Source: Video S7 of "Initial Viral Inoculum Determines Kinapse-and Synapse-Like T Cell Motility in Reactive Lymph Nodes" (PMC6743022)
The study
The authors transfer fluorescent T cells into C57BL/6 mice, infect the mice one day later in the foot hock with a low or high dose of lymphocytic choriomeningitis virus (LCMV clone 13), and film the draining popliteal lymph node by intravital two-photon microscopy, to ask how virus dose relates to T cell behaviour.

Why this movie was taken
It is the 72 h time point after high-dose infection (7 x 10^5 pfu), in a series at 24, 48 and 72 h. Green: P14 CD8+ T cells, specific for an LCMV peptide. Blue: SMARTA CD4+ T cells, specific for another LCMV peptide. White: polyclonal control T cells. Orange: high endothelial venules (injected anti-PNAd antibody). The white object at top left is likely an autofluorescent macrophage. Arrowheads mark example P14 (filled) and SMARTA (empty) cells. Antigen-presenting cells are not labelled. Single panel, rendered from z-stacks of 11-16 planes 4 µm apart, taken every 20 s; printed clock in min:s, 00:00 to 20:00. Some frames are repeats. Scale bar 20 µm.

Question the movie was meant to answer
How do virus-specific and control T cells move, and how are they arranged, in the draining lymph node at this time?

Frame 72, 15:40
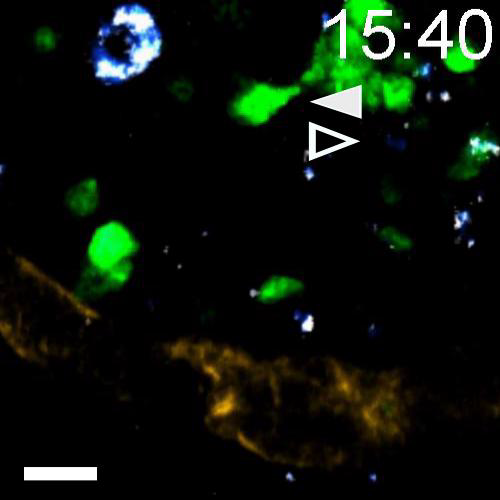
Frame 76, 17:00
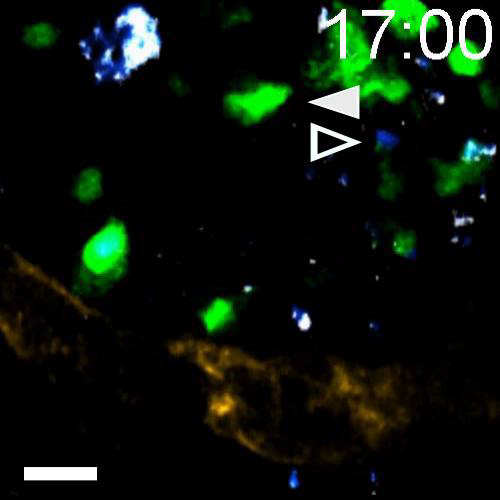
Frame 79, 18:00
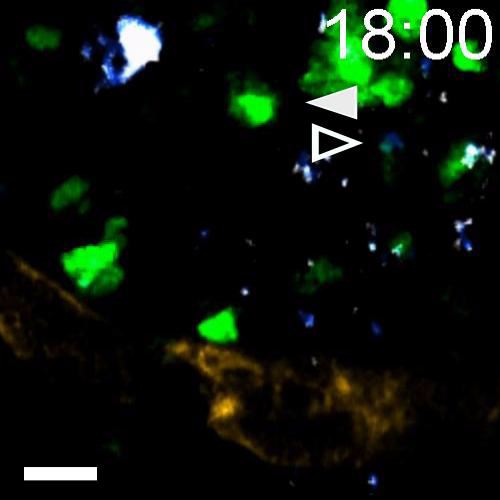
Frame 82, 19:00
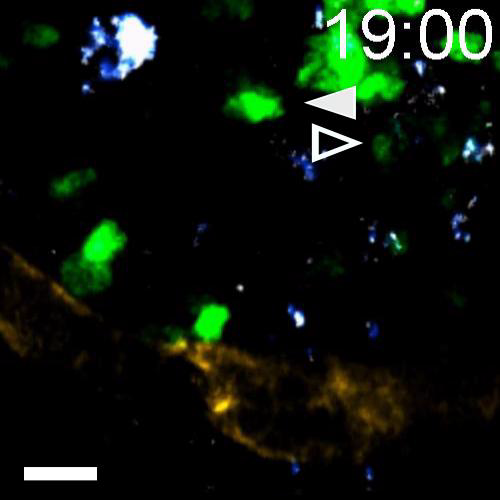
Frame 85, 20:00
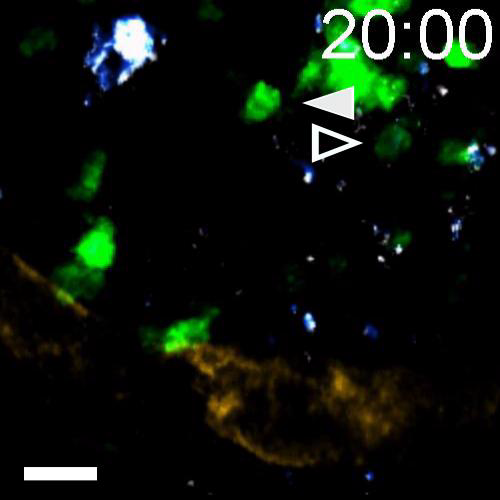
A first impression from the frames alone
A dim P14 cell reaches the SMARTA cell, overlaps it and replaces it; the SMARTA cell never returns. Seen: from about 16:40 a dim P14 process extends along a line to the SMARTA cell. At 17:40–18:00 the two signals overlap as a graded mixture, and the SMARTA signal shrinks. From 18:40 the P14 body sits in the same place, rounds up and spreads to 20:00. For the previous 17 minutes the SMARTA cell had dimmed and recovered repeatedly but always came back. Inference: the P14 cell may have displaced it from a shared antigen-presenting cell, the SMARTA cell may have left in depth by coincidence, or, least likely, it was engulfed or damaged. CD8 and CD4 cells sharing one dendritic cell is established elsewhere. A sequential hand-over of one spot on this time scale would be more unusual. It rests on one event.

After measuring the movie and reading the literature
Helper T cell vanishes as killer T cell arrives
In one event in an infected mouse lymph node, a dim killer T cell moves about 13 µm onto the place of a loitering helper T cell just as the helper cell's signal disappears; the movie cannot show whether one displaced the other or the helper cell simply left the filmed depth.

The first reader described a real sequence, seen once. At 72 h after high-dose infection a dim P14 CD8 cell lies about 13 µm below a SMARTA CD4 cell that has loitered in one small area for 17 minutes. From about 16:20 the P14 cell points a thin process at it, the body follows, and by 17:20-18:00 the signals overlap in projection. The SMARTA signal is 68 units at 17:40, 19 at 18:00 and about 1 at 18:20. The P14 cell then rounds up with its centre under 1 µm from the last SMARTA position. The SMARTA cell brightens during the overlap and fades afterwards, it wandered up to 5 µm, and 'never returns' covers only about 100 seconds.

The cause is untested. The movie is a projection, the original planes are not available and no presenting cell is labelled.

I favour, at about 55%, a P14 cell moving in while the SMARTA cell left in depth. At 15:40-16:00 the SMARTA signal fell to about a tenth with the P14 body some 15 µm away, then recovered. Vessel signal fell to 26% on the left but stayed at 97% on the right, which suggests, without proving, a change in imaged depth. In the 48 h movie three SMARTA cells clearly vanish inside the field with no P14 cell there.

Other results pull against coincidence. P14 occupancy of a given dark spot is rare, about 1% even near P14 cells. SMARTA tracks end soon after green arrival in 6 of 23 cases against 7% of track-frames, but that count includes this event, fast cells in an uninfected node and tracking failures. The dim P14 and SMARTA signals did not vary together. My earlier impression that SMARTA losses are common was too strong: of 15 automatic track ends viewed, 3 were clear losses and 9 were false.

The replacement itself did not recur: 0 of 24 automatic ends in five other movies, where opportunities were few. Engulfment is unlikely, as little blue remains and blue shows through bright green elsewhere.

The paper does not report this event. Figure 4K shows the scene only to 5:20. The Discussion mentions P14 clusters with interspersed SMARTA cells on a proposed common dendritic-cell platform. The nearest imaging I opened shows CD8 cells recruiting CD4 cells in spleen, the reverse of displacement.

The original planes at 17:20-19:00 would decide: the SMARTA cell either exits through the top or bottom plane, or moves aside within the stack as the P14 cell arrives.

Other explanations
1. DISPLACEMENT (hand-over) at a shared presenting cell (about 22%). For: tight timing, a directed process, final positions under 1 µm apart, and the paper's remarks on interspersed cells and competition for DCs. Against: 1 event, 0 of 24 automatic ends elsewhere, no APC label, no z, a similar dip without contact, a wandering SMARTA cell.
2. DIRECT P14-SMARTA CONTACT that makes the SMARTA cell move off (about 13%). For: CD8-CD4 contacts are described in spleen (PMC5501581); in S6 a SMARTA cell touches a P14 cell and a blue cell, probably the same, is then seen beyond it. Against: in spleen the contact recruited the CD4 cell; the fleck 8 µm to the right at 18:40 is too faint to follow as a departing cell.
3. ENGULFMENT OR KILLING (about 3%). Against: summed blue falls about 20-fold in 40 s (74.6 to 3.7) and is not retained in the P14 body; no debris trail is followed. The faint cyan in frame 85 is not excluded as residue.
4. HIDDEN BEHIND THE P14 CELL BY RENDERING (about 3%). Against: the display adds channels; blue shows as cyan inside saturated P14 signal at the left cell in frames 73-76 and in the overlap.
5. BLEACHING or another cause (about 4%). Bleaching is contradicted by recovery to 68 just before the loss.

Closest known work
PMC5501581 (passages opened), nearest: spleen imaging in which CD8 cells bind DCs stably, contact motile CD4 cells and recruit them into three-cell complexes. Same: CD4 and CD8 cells meeting at one presenting cell. Differs: labelled DCs, spleen, no virus, and recruitment instead of displacement. It also cites two reports of CD4 and CD8 cells clustering on XCR1+ DCs; these were not found by search or opened. Left as new: only a possible sequential replacement, from 1 event.
PMC6049032 (passages opened): a tracking database listing sudden or progressive cell disappearance near the field boundary as a standard problem. Same: the ordinary explanation. Differs: no CD4/CD8 case.
PMC13269276 (search result only, not opened): model of competition for DC access. Same: the competition idea. Differs: simulation.
PMC10858872 (search result only, not opened): CD4 and CD8 effector cells clustering with DCs in liver. Same: shared DC sites. Differs: liver, no replacement in the abstract opening.

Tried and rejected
Repeated frames: none at 74-85. Opaque rendering: disfavoured by cyan inside bright P14 cells. Shared dimming of SMARTA and P14 cells: not supported. Whole-scene brightness jitter: frame-to-frame SMARTA changes correlate at most 0.33 with other signals. First SMARTA measurement cut off the cell and gave false zeros at 11:40-12:00; redone in a check. Automatic track ends as a rate of SMARTA loss: withdrawn, because only 3 of 15 viewed were clear losses. Four ends elsewhere with high green afterwards in S6 and S4 were viewed: a speck with the SMARTA cell moving away, a passing contact, a still-present bright SMARTA cell, and specks.

